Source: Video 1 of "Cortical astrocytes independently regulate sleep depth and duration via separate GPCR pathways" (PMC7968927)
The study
The authors image calcium in cortical astrocytes of living mice during natural sleep and wake while recording brain field potential, muscle activity and locomotion. They also manipulate G-protein-coupled receptor signalling in astrocytes to ask what these cells do in sleep.

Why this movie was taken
It is part of the basic description of unmanipulated (endogenous) astrocyte activity, with no DREADD or drug. An adult C57Bl/6 mouse, head-fixed on a treadmill, expresses the calcium indicator GCaMP6f in astrocytes from a virus (brighter when calcium rises). One field in layer 2/3 of primary visual cortex (V1) is seen by two-photon microscopy through a cranial window. Single panel, greyscale; the caption says events detected by the AQuA software are overlaid, though no overlay is evident in the first and last frames. Behavioural state is written upper left when shown ('wake' in the last frame). About 20 min of recording, acquired at about 1.7 frames per second and played at 30 per second. No clock is printed. Scale bar 50 µm.

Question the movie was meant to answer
What does spontaneous astrocyte calcium activity look like in space and time, and how does it compare between behavioural states?

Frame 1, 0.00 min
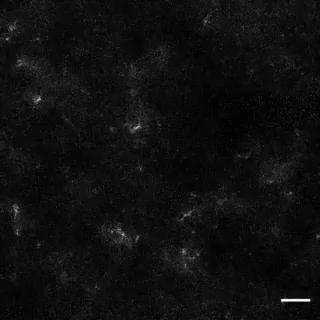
Protoplasmic astrocytes in layer 2/3 of visual cortex each send branched processes into their own largely separate territory, where fine leaflets wrap synapses and endfeet contact vessels. From other work, their cytosolic calcium rises mainly when G-protein-coupled receptors, such as α1-adrenergic receptors driven by locus coeruleus noradrenaline, trigger IP3-dependent release from the endoplasmic reticulum; smaller local events can also arise in processes from calcium entry or mitochondria. Because arousal sets noradrenaline tone, calcium should vary with sleep and wake, and this recording asks how, with no drug or DREADD acting on the cells.

At this moment the astrocyte network is mostly quiet. GCaMP6f is dim across most of the field, with no wave or shared rise linking the cells. Scattered somata and short proximal branches stand out, and a few cells show a hazy halo tens of micrometres wide, which is probably the unresolved mesh of their fine processes. One frame cannot separate ongoing calcium events from resting fluorescence, since compact bright spots may simply hold more indicator, and dark areas may be poorly labelled cells, neurons or vessels. No state label is shown, so the low activity fits either sleep or quiet wakefulness.

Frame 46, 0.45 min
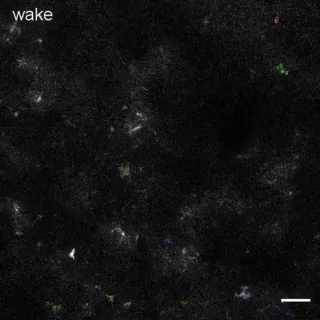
The mouse is now scored as awake, and its astrocytes are producing small, local calcium events rather than a shared network response. For the first several seconds almost nothing is active. Two or three specks then appear and vanish within seconds, while one compact site, roughly 10-20 µm long, switches on and stays bright for at least 14 s, slow enough to suggest sustained calcium release in a process or soma.

By the end, about eight detected patches, mostly under 25 µm, occupy scattered, separate territories. Their near-coincidence could reflect a brief noradrenaline rise reaching many cells, but structures shift slightly in focus at the same moment, so brain movement may create some of them.

The somata and branches seen at the start have hardly changed, which supports reading them as resting fluorescence. The wake label also makes quiet wakefulness the likelier state for that opening frame, though locomotion is not shown.

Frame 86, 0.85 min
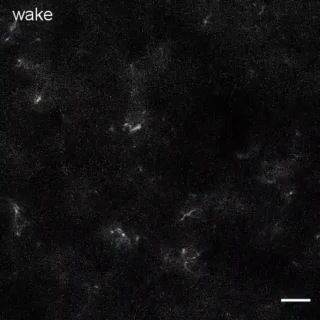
The astrocytes have just fired a shared calcium burst and returned to rest. Within about 4 s, dozens of detected events appear across the field. The largest, roughly 50-70 µm long, could fill much of one cell's territory, while many smaller ones remain confined to process-sized patches. Most fade over the next 4-8 s. One central cell retains activity in its branches for several seconds longer, and by the end almost no events remain.

Such near-simultaneous onset at distant sites, with no visible travelling front, fits a common input better than cell-to-cell spread. Probably a brief arousal or movement released noradrenaline, driving IP3-dependent release before calcium was pumped away. The earlier scattered patches now look like the start of this burst. The hazy cell toward the far side joins in its own way: its arbor brightens diffusely, to roughly half above rest, but hosts no detected patch, so recruitment differs between cells.

Branches look sharper afterwards, so a focal shift may contribute, but seconds-long decay from previously dim territories supports real calcium. The state stays wake, so wakefulness alone does not keep calcium high.

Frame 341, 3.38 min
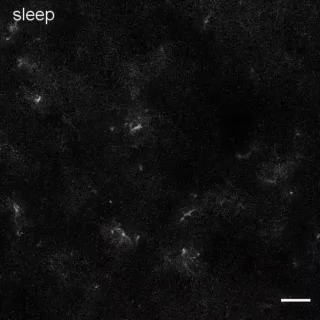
The mouse has passed from wake into sleep, and its astrocytes stay quiet: no shared burst like the waking one occurs over more than two minutes of sleep, which begins at about 1.07 min. Usually only one site or none is active at a time. Small events, mostly under 20 µm, switch on in scattered places and are generally gone within 5 s, including one detected at the field's edge and others in dim tissue near the central cell. A few spots fire more than once, so these are probably genuine events at favoured sites rather than noise.

Probably locus coeruleus firing has fallen, so less noradrenaline reaches astrocyte receptors and IP3-driven release rarely recruits whole territories. Small process events could persist through local calcium entry or mitochondria. In other work, cortical astrocyte calcium signalling also falls in natural sleep (PMC7338360). Somata, branches and hazy arbors keep nearly the same brightness, consistent with resting fluorescence, though GCaMP6f reports small changes in resting calcium poorly.

A burst lasts several seconds, and following the field every few seconds shows none, so its absence here is real. The cells were also quiet in parts of wake, so quiet alone does not identify sleep.

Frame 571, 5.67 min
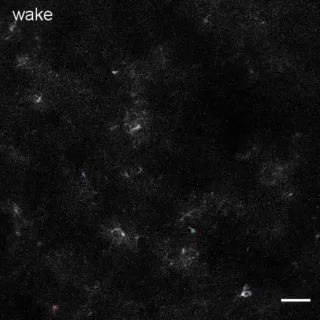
The mouse sleeps until about 5.1 min and then wakes, and its astrocytes produce local calcium events in both states without a shared burst so far. Sleep was not silent. At about 4.35 min a patch some 20 µm long lit up over the near-edge cell's arbor and dimmed over about 12 s. A neighbour of the central cell, a compact site roughly 10-20 µm long in dim tissue, and several smaller spots then followed one after another over the next half minute. They overlapped only in twos and threes and never grew into a burst, so process-scale signalling continues in sleep, more strongly than the earlier specks suggested.

Waking itself is almost silent: for the first half minute only a speck or two appears. Then, about 35 s after the wake label, five scattered patches, roughly 5-20 µm, are active in separate territories. This fits a modest rise in noradrenaline that recruits sensitive processes without filling whole cells, though independent local events are possible. Several branches blur while others come into view, probably because the awake brain moved, so some patches may be focal artefacts. No burst accompanies the sleep-wake transition.

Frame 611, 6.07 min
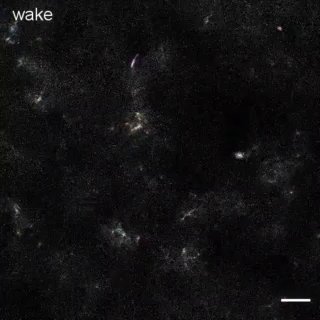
The astrocytes have fired a second shared calcium burst, this time after sleep, and are nearly back to rest. Within about 4 s, small events flicker in processes around the central cell and several neighbours. By 8 s, dozens of patches are active across the field, and the activity around the central cell spans about 100 µm, perhaps including parts of adjoining astrocytes. Events probably began in fine processes, where receptors are plentiful, before filling larger domains by IP3-driven release.

Most patches fade over the next 8-12 s, but recruitment is not strictly synchronous: a patch beyond the central cell appears only late in the burst. That could reflect slower local release or limited spread. A thin curved process there and a compact site on a branch beside the hazy cell remain bright at the end, perhaps through prolonged release.

The scattered patches in the last note now look like this burst's prelude. It peaks about 45 s after the wake label appears, so a later arousal or movement, with noradrenaline release, may have triggered it rather than waking itself.

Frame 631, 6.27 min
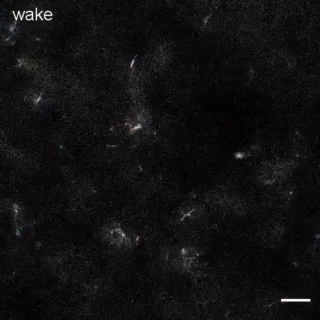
The astrocytes have produced a third, much weaker flurry of calcium events and are settling again. After a few quiet seconds, the central cell's branches brighten along about 30 µm. Within another 2 s, roughly a dozen small patches, mostly under 15 µm, are active around it and in distant territories. Most fade quickly. A short process below the central cell, which had fired in the burst about 17 s earlier, fires again just as strongly.

The scattered timing suggests a weak shared input, perhaps a small noradrenaline pulse, reaching only the most responsive processes. The central cell's own response is only about a quarter of its previous one, so parts of the network may be refractory, with IP3 receptors inactivated or stores not fully refilled; a refractory period after locomotion-evoked responses is described for cerebellar astrocytes (PMC7710743). The short process shows that any refractoriness is not uniform.

Two sites never went quiet. The compact site on the branch beside the hazy cell brightens further and peaks with the flurry, and the curved process beyond the central cell barely dims. Both switched on during the burst and have lasted 20-30 s, which suggests prolonged or renewed calcium release rather than a passing focal shift.

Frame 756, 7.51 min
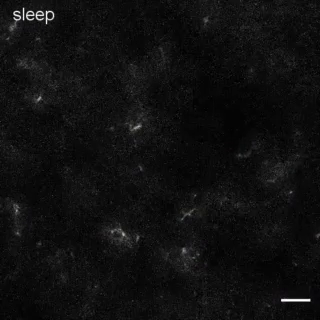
The astrocytes return to rest while the mouse is still awake, and stay quiet as it falls asleep again at about 7.15 min. The compact site on the branch beside the hazy cell loses its brightness within about 10 s, leaving a dim branch. The curved process beyond the central cell fades more slowly, over about 15 s. Both decline smoothly, as expected if release stops and pumps clear the calcium.

Later waking activity is limited to a few specks. One compact site, about 10 µm across beside the branched cell, is the exception: it switches on at about 6.85 min, stays bright for roughly 20 s while everything around it is quiet, and fades only a few seconds after the sleep label appears. Its isolation suggests release confined to a process, running independently of the network and little affected by the change of state.

This order implies that sleep onset did not end the flurry. Probably noradrenaline release had already subsided as arousal waned, and pumps then cleared the calcium. Somata and arbors keep their brightness in sleep, again consistent with resting fluorescence. No burst occurs around the transition.

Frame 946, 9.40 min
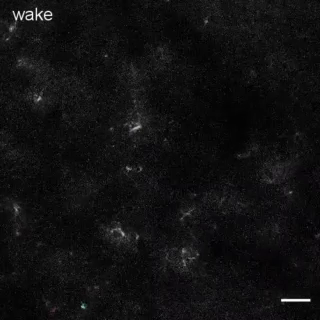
The astrocytes keep up sparse, process-scale calcium signalling through this sleep bout, and as the mouse wakes at about 9.1 min they again show no shared burst at first. Sleep events are small, mostly under 16 µm, and nearly all are gone within about 5 s. They do not come from random places: a spot in dim tissue near the edge fires at about 8.0, 8.2 and 9.0 min, and another close to it fires at about 8.4, 8.7 and 8.8 min. Scattered timing argues against a common input, and repetition suggests favoured processes with independent local calcium entry or release while noradrenaline is probably low.

Around the change to wake, two compact sites light beside and just beyond the central cell, one starting in the last seconds of scored sleep. A detected patch about 20 µm long then appears between the branched cell and the near-edge cell and dims over several seconds. By the end a patch near the field's edge is active, and two short curved segments spanning roughly 25 µm stand out below the central cell, the left one newly bright. These could be active processes, or an endfoot curving around a small vessel, though other branches sharpen too, so waking movement may contribute. About 18 s into wake, the network as a whole is still not recruited.

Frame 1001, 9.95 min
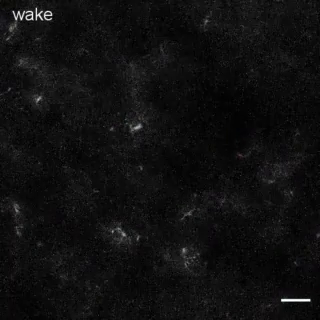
The astrocytes fire another shared calcium burst soon after waking, then return to rest while the mouse stays awake. Within about 6 s, dozens of sites light up across separate territories. The left of the two curved segments below the central cell brightens first, its partner follows, and they merge into the largest domain, about 60 µm across; most other sites remain process-sized. Both segments were therefore early calcium activity rather than structure shifted into focus. Nearly all sites have gone 6 s later. A few around the central cell fade over another 10-15 s, while a branch beside the hazy cell brightens after the main burst and dims over about 20 s, suggesting slower local release or clearance. The hazy cell's arbor joins only with a weak, diffuse rise.

Scattered onset fits a common input, probably noradrenaline rising with arousal and driving IP3-dependent release. The burst peaks about 24 s after the wake label, so it follows waking closely, although a later movement could be the trigger. Continued wake again fails to sustain the network response.

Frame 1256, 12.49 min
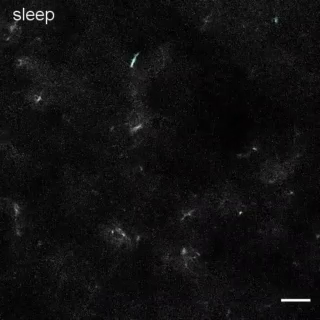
The astrocytes stay sparse through more than two minutes of renewed sleep, then several separate processes become active within about 10 s of each other. The mouse is asleep from about 10.0 min, after the burst had already faded, so sleep onset again does not end the network response. Isolated events follow, fitting low noradrenaline: most are small and last one or two seconds, but near 10.9 min a site of about 20 µm just beyond the central cell lights for several seconds, followed by a process nearly 30 µm long next to a distant soma.

Near the end of this stretch the end of the branch beside the hazy cell brightens first. A few seconds later a thin, straight process beyond the central cell, about 25-30 µm long and in the place that stayed bright after the second burst, and a compact spot below the central cell switch on. Sites near the field's edge and in a distant territory then follow. Surrounding somata and arbors are unchanged, which favours calcium rises confined to processes over a focal shift.

Four sites active together weaken the view that sleep events are always independent. A small noradrenaline pulse, perhaps a microarousal, could recruit sensitive processes, but the staggered onsets equally fit chance coincidence.

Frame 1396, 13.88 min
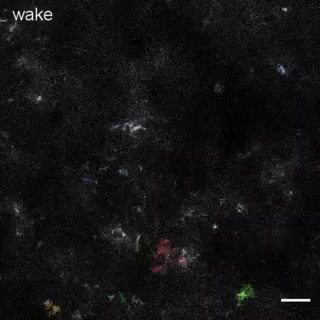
The astrocytes pass through a busier minute of sleep, let that activity die away, then respond across many territories as the mouse wakes. The thin process beyond the central cell stays bright from about 12.4 to 13.1 min, some 45 s, as one prolonged event confined to that process. The end of the branch beside the hazy cell also stays active, weakly, for more than 30 s, while the other companion sites are gone within seconds. New spots meanwhile appear beside the central cell and near the field's edge, so up to about eight sites are active together near 12.6 min. They start at different times and do not spread into a burst. This fits a spell of raised local excitability, or repeated weak input, better than one shared pulse.

The wake label appears at about 13.75 min, after a quiet half minute. About 7 s later the awake mouse has ten or more active patches. The largest, roughly 55 µm long, fills tissue beside the near-edge cell and touches its arbor; others are 15-40 µm, including a process of the central cell. This is the closest coupling to waking so far, probably noradrenaline driving IP3-dependent release. The branched cell blurs as other spots sharpen, so movement may add small patches, but hardly the broad ones. It is not yet clear whether this burst is rising or fading.

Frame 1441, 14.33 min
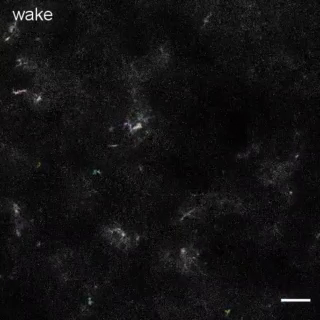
The astrocytes were still in the rising phase of this burst in the last note; within 4 s dozens of territories are active. The patch by the near-edge cell widens to about 65 µm and takes in more of that cell's arbor, while patches of 15-40 µm appear in tissue that was dim. This fits receptor-driven IP3 release growing within each domain, with distant onsets again pointing to a common input, probably noradrenaline. Most fade over the next 5-10 s, presumably as pumps clear calcium. The hazy cell's arbor brightens diffusely, to some 40% above rest, without filling a patch.

A branch of the central cell stays active longer. The wake label drops out for a few seconds during the decay, perhaps an unscored or moving epoch.

About 18 s after the peak, a weaker flurry of specks appears and largely fades within 5 s. It resembles the small flurry after the second burst, consistent with partly refractory cells or a weaker input, though movement may add specks. A short process below the central cell, about 15 µm long, fires in both: it lights as the burst decays, falls quiet within about 5 s, then fires again about 17 s later almost as strongly. Individual processes can therefore respond again before the network as a whole does.

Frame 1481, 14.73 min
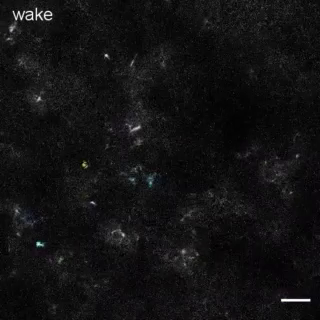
The astrocytes settle after the weak flurry, then begin recruiting separate territories again while the mouse stays awake. Most specks, and the short process below the central cell, are gone within 4 s. Detected activity beside that cell's bright branch lingers about 8 s before fading, and the network stays quiet until only a few sites appear about 20 s into the interval. Within another 4 s, roughly ten are active, including paired patches below the central cell spanning about 60 µm and a diffuse patch of about 30 µm beside a cell at the field's edge.

A compact site near that edge was already faintly visible and then brightened sharply, which fits calcium rising in a labelled structure rather than one shifting into focus. Staggered onsets suggest renewed receptor drive, probably noradrenaline, reaching sensitive processes first. Any refractoriness after the burst is therefore partial or short. The hazy cell still barely responds. This may be the prelude to another burst or only a second flurry.

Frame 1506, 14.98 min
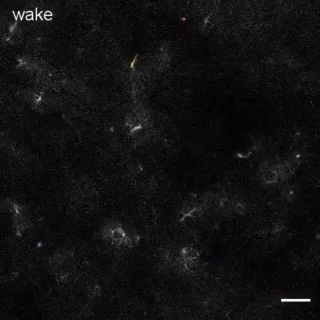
The flurry was a prelude: the astrocytes complete another shared burst, then return nearly to rest while the mouse stays awake. Within about 2 s the paired patches below the central cell merge into one domain about 60 µm across, and the diffuse patch at the near edge fills to about 40 µm. Some 2-3 s later, roughly 30 mostly process-sized sites are active in distant territories, fitting shared receptor drive, probably noradrenergic. Most fade within 5 s, presumably as pumps clear calcium.

Below the large domain, a small patch activates next and then a thin process farther out, as the domain itself fades. This may be short-range spread, or simply slower release; the process lasts about 5 s. A straight process beyond the central cell, about 25 µm long, stays active for over 12 s.

This burst comes about 50 s after the last one, so any refractoriness was largely over by then. The hazy cell again barely joins; a curved process beside it brightens, but other branches sharpen too, so focus may contribute.

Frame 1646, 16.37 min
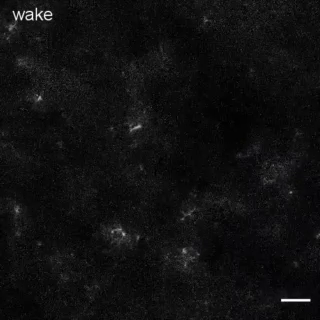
The astrocytes return to rest and stay quiet for about 80 s of labelled wake, with no shared burst. The straight process beyond the central cell fades out over about 9 s, and the curved process beside the hazy cell has dimmed too. That shared decline fits calcium clearance, though focus could still explain the curved one.

Late in this stretch, a few sites about 3-17 µm across appear near the near edge: a spot beside an arbor and a short process, then a few different compact spots. Almost all are gone within a few seconds, so local entry or release in single processes probably continues without wider recruitment.

The previous burst followed its predecessor by only about 50 s, so refractoriness is an unlikely reason for this silence. More likely the mouse is in quiet wakefulness and lacks the phasic noradrenaline that drives IP3-dependent release; locomotion is not shown. This quiet wake looks much like sleep in the number of active sites, so low activity alone does not separate the two states.

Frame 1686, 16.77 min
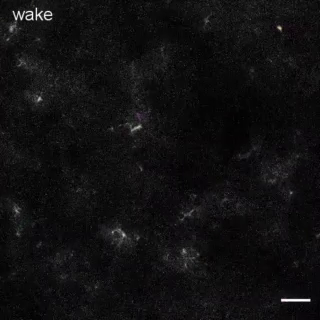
The astrocytes break their long waking silence with another shared calcium burst, then return almost to rest, all without a change in the scored state. Within 4 s about two dozen sites activate across separate territories. By 8 s there are more, including fresh sites near the near edge and around the central cell, and most are gone 4 s later.

Two adjoining patches below the central cell span about 55 µm, probably the domain recruited in the previous burst, and the near-edge cell's arbor joins too. The hazy cell again takes part only by a diffuse brightening of about a third, without a detected patch, so the style of response seems to differ between territories. Such distant, near-simultaneous onsets fit phasic noradrenaline driving IP3-dependent release, perhaps from a movement or arousal not shown. The burst also supports the last note's view that the silence reflected missing input.

The central cell clears more slowly: a process about 45 µm long fades over 8 s, and a patch beside it dims over 12-16 s. A compact spot near the far edge appears only afterwards, probably an independent local event.

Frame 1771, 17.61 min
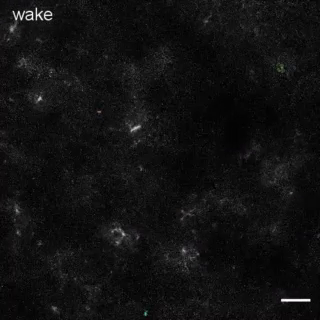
The astrocytes finish clearing calcium from the burst and return to sparse local signalling for about 50 s of continued wake. The compact far-edge spot is gone within about 8 s. The patch beside the central cell is still faintly detected then and disappears by the next view, so its decay was longer than the last note suggested, probably reflecting slow release or clearance in that domain.

Single sites then activate at different times. One end of an edge cell's process brightens in one view only, while a spot just beyond the central cell stays active for about 10 s. Later, a few small sites appear in distant territories and are replaced by others, including a patch about 15 µm across. Somata and arbors barely change, which favours local entry or release over a focal shift.

Without wider recruitment, phasic noradrenaline is probably low again, and no burst occurs in this stretch. The latest scattered sites could be independent events or another prelude.

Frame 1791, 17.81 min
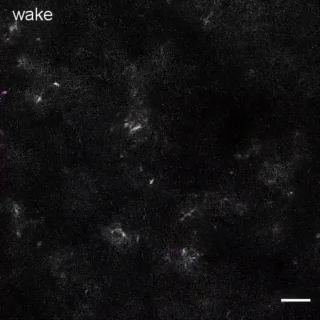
The scattered sites in the last note were a prelude: the astrocytes fire another shared calcium burst about 70 s after the previous one, then settle while still awake. Within about 2 s, roughly 20 sites activate in distant territories, and more join over the next 2 s, including clusters between the central cell and its neighbours. The largest, about 30-40 µm across, stay well short of filling a cell. Such near-simultaneous onsets again fit phasic noradrenaline driving IP3-dependent release, here probably a moderate pulse. The hazy cell once more barely joins.

Most sites fade within a further 2-4 s, presumably as calcium is pumped away. A spot beside the central cell's bright branch outlasts them by a few seconds, and a small event on the near-edge cell dims over about 8 s, so clearance or release differs between domains. Afterwards, a process about 10 µm long near another soma brightens gradually over 4 s, and a compact spot appears below the central cell. These late single sites look like independent local release, though slight refocusing could contribute.

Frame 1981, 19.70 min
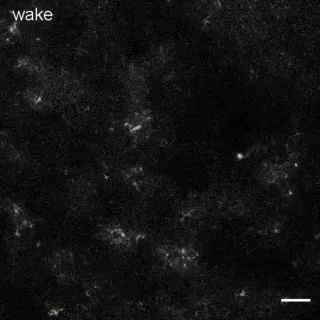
The astrocytes fall back to sparse local signalling through a brief sleep episode, then activate in many territories well after waking. After the last burst only isolated events appear: small sites, then the thin process about 20-25 µm long beyond the central cell, which lights from its outer end for about 10 s just before the wake label drops out. It is the same structure that was active in sleep near 12.5 min and after earlier bursts, so it is a recurrent site. Scored sleep lasts only about 14 s, from roughly 18.7 to 18.9 min, with a few unscored seconds on either side. The cells are quiet there. Only a handful of specks appear as the wake label returns at about 19.0 min, and the next half minute is quiet too.

About 40 s into wake, many sites are bright: a compact spot about 10 µm across at the end of the branch beside the hazy cell, a cluster of about 35 µm below the central cell, a near-edge patch of about 25 µm, and fine processes of the near-edge cell. This fits later arousal or movement driving noradrenaline release, rather than waking itself. The branched cell changes shape as others sharpen, so refocusing probably contributes, but hardly explains the compact spot or near-edge patch. It is not yet clear whether this is a burst rising or a limited flurry.

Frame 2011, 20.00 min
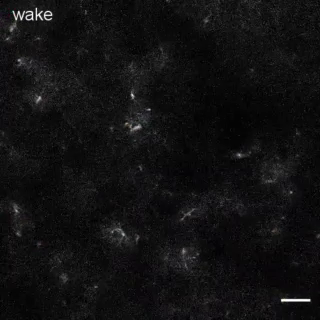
The flurry in the last note was the onset of another shared calcium burst, which the astrocytes complete and largely clear within about 16 s of continued wake. Within 3 s, the cluster below the central cell expands to about 55 µm, a neighbouring dim territory activates along roughly 70 µm, and the near-edge cell's arbor joins. By 6 s, dozens of sites are active in distant territories, fitting phasic noradrenaline and IP3-dependent release. The domains are not in step: the first cluster has already shrunk to a remnant while its neighbour brightens, so release and clearance probably vary locally. This time the hazy cell takes a clearer part: its arbor brightens by nearly half, and a small event lights within it at the peak, so its weaker responses before were not a fixed inability.

Most sites fade over the next 5-8 s. The compact site on the branch beside the hazy cell outlasts them and dims only at the end, when a new spot appears beyond the central cell, probably independent local release.

Across this recording, the bursts arose in wake but occupied only moments of it, whereas sleep showed mainly sparse process signalling. Arousal pulses therefore seem likelier drivers than wakefulness itself, though neither noradrenaline nor locomotion is shown.

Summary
Cortical astrocytes turn receptor signals, notably noradrenaline, into calcium release from the endoplasmic reticulum, then pump the calcium away; single processes can also signal alone. Here two modes alternated. In wake, eight shared bursts recruited dozens of sites in separate territories within seconds and faded largely over 4-12 s, peaking near 0.5, 5.8, 9.5, 13.9, 14.8, 16.4, 17.6 and 19.8 min. Most sites stayed process-sized; the largest domains reached about 50-100 µm. Weak flurries followed at about 6.2 and 14.2 min. No consistent travelling front was visible, which fits a common input better than cell-to-cell spread.

Between bursts, and through the sleep bouts at about 1.1-5.05, 7.15-9.05 and 10.0-13.7 min and a 14 s one near 18.8 min, activity was sparse and local. All four awakenings were followed by a burst, but only after a delay: the bursts peaked about 11, 24, 45 and 47 s after the wake label. The other four arose within continuing wake. Resting somata and arbors barely changed. Noradrenaline was not measured.

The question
Largely answered for this field. Spontaneous activity consists mostly of brief process-scale events, punctuated by shared bursts. All eight bursts were in wake; none occurred in about 10 min of scored sleep, followed every few seconds, against a similar total of wake. Sleep showed isolated events, with about eight sites together at most (12.6 min), against 60-100 in a burst. Wake between bursts was nearly as quiet as sleep, with on average about one or two active sites against one, as at 15.1-16.3 min. State therefore sets the likelihood of bursts more than a steady level. This agrees with reduced astrocyte signalling in sleep elsewhere (PMC7338360). There, however, the rise often preceded awakening from slow-wave sleep by 1-2 s, whereas here it lagged the label.

This is one field in one mouse, counted by a simple brightness threshold. Locomotion and sleep stage are not shown, and movement may create some small events.

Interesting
1. Local events return to the same sites in both states. A process beyond the central cell was active in wake (5.8-6.5, 14.7-15.1 and 18.4-18.5 min) and for 45 s in sleep (12.4-13.1 min), and about two thirds of small events outside bursts fell where another occurred at a different time, against about a quarter expected by chance. These may be hotspots rich in release channels, mitochondria or synaptic input, able to act without a burst. Recurrence is fairly certain, mechanism unknown. Map event frequency per site across states, then repeat in IP3R2-deficient astrocytes; in other work, event frequency in sleep was not significantly reduced without IP3R2 (PMC7338360).

2. Cells answered the same bursts in different styles. The hazy cell brightened diffusely in every burst, by about 25-57% over rest, but a clear event within its arbor appeared only in the last, whereas the central cell filled large domains. The hazy cell may have fewer adrenergic receptors or more indicator buffering, or its release sites may lie out of focus. The pattern is fairly certain, the cause not. Apply an α1 agonist locally, image the cell in three dimensions, and stain for receptors afterwards.

3. Weak flurries followed two bursts within about 20 s, whereas full bursts recurred after about 50 s. This could mean refractoriness or weaker input. One short process below the central cell fired nearly as strongly or more strongly in both flurries, about 17 s after firing in the burst, so refractoriness is not uniform. Confidence is low with two cases. Stimulate locus coeruleus with paired pulses at varied intervals while imaging a noradrenaline sensor and astrocyte calcium, and compare recovery site by site.

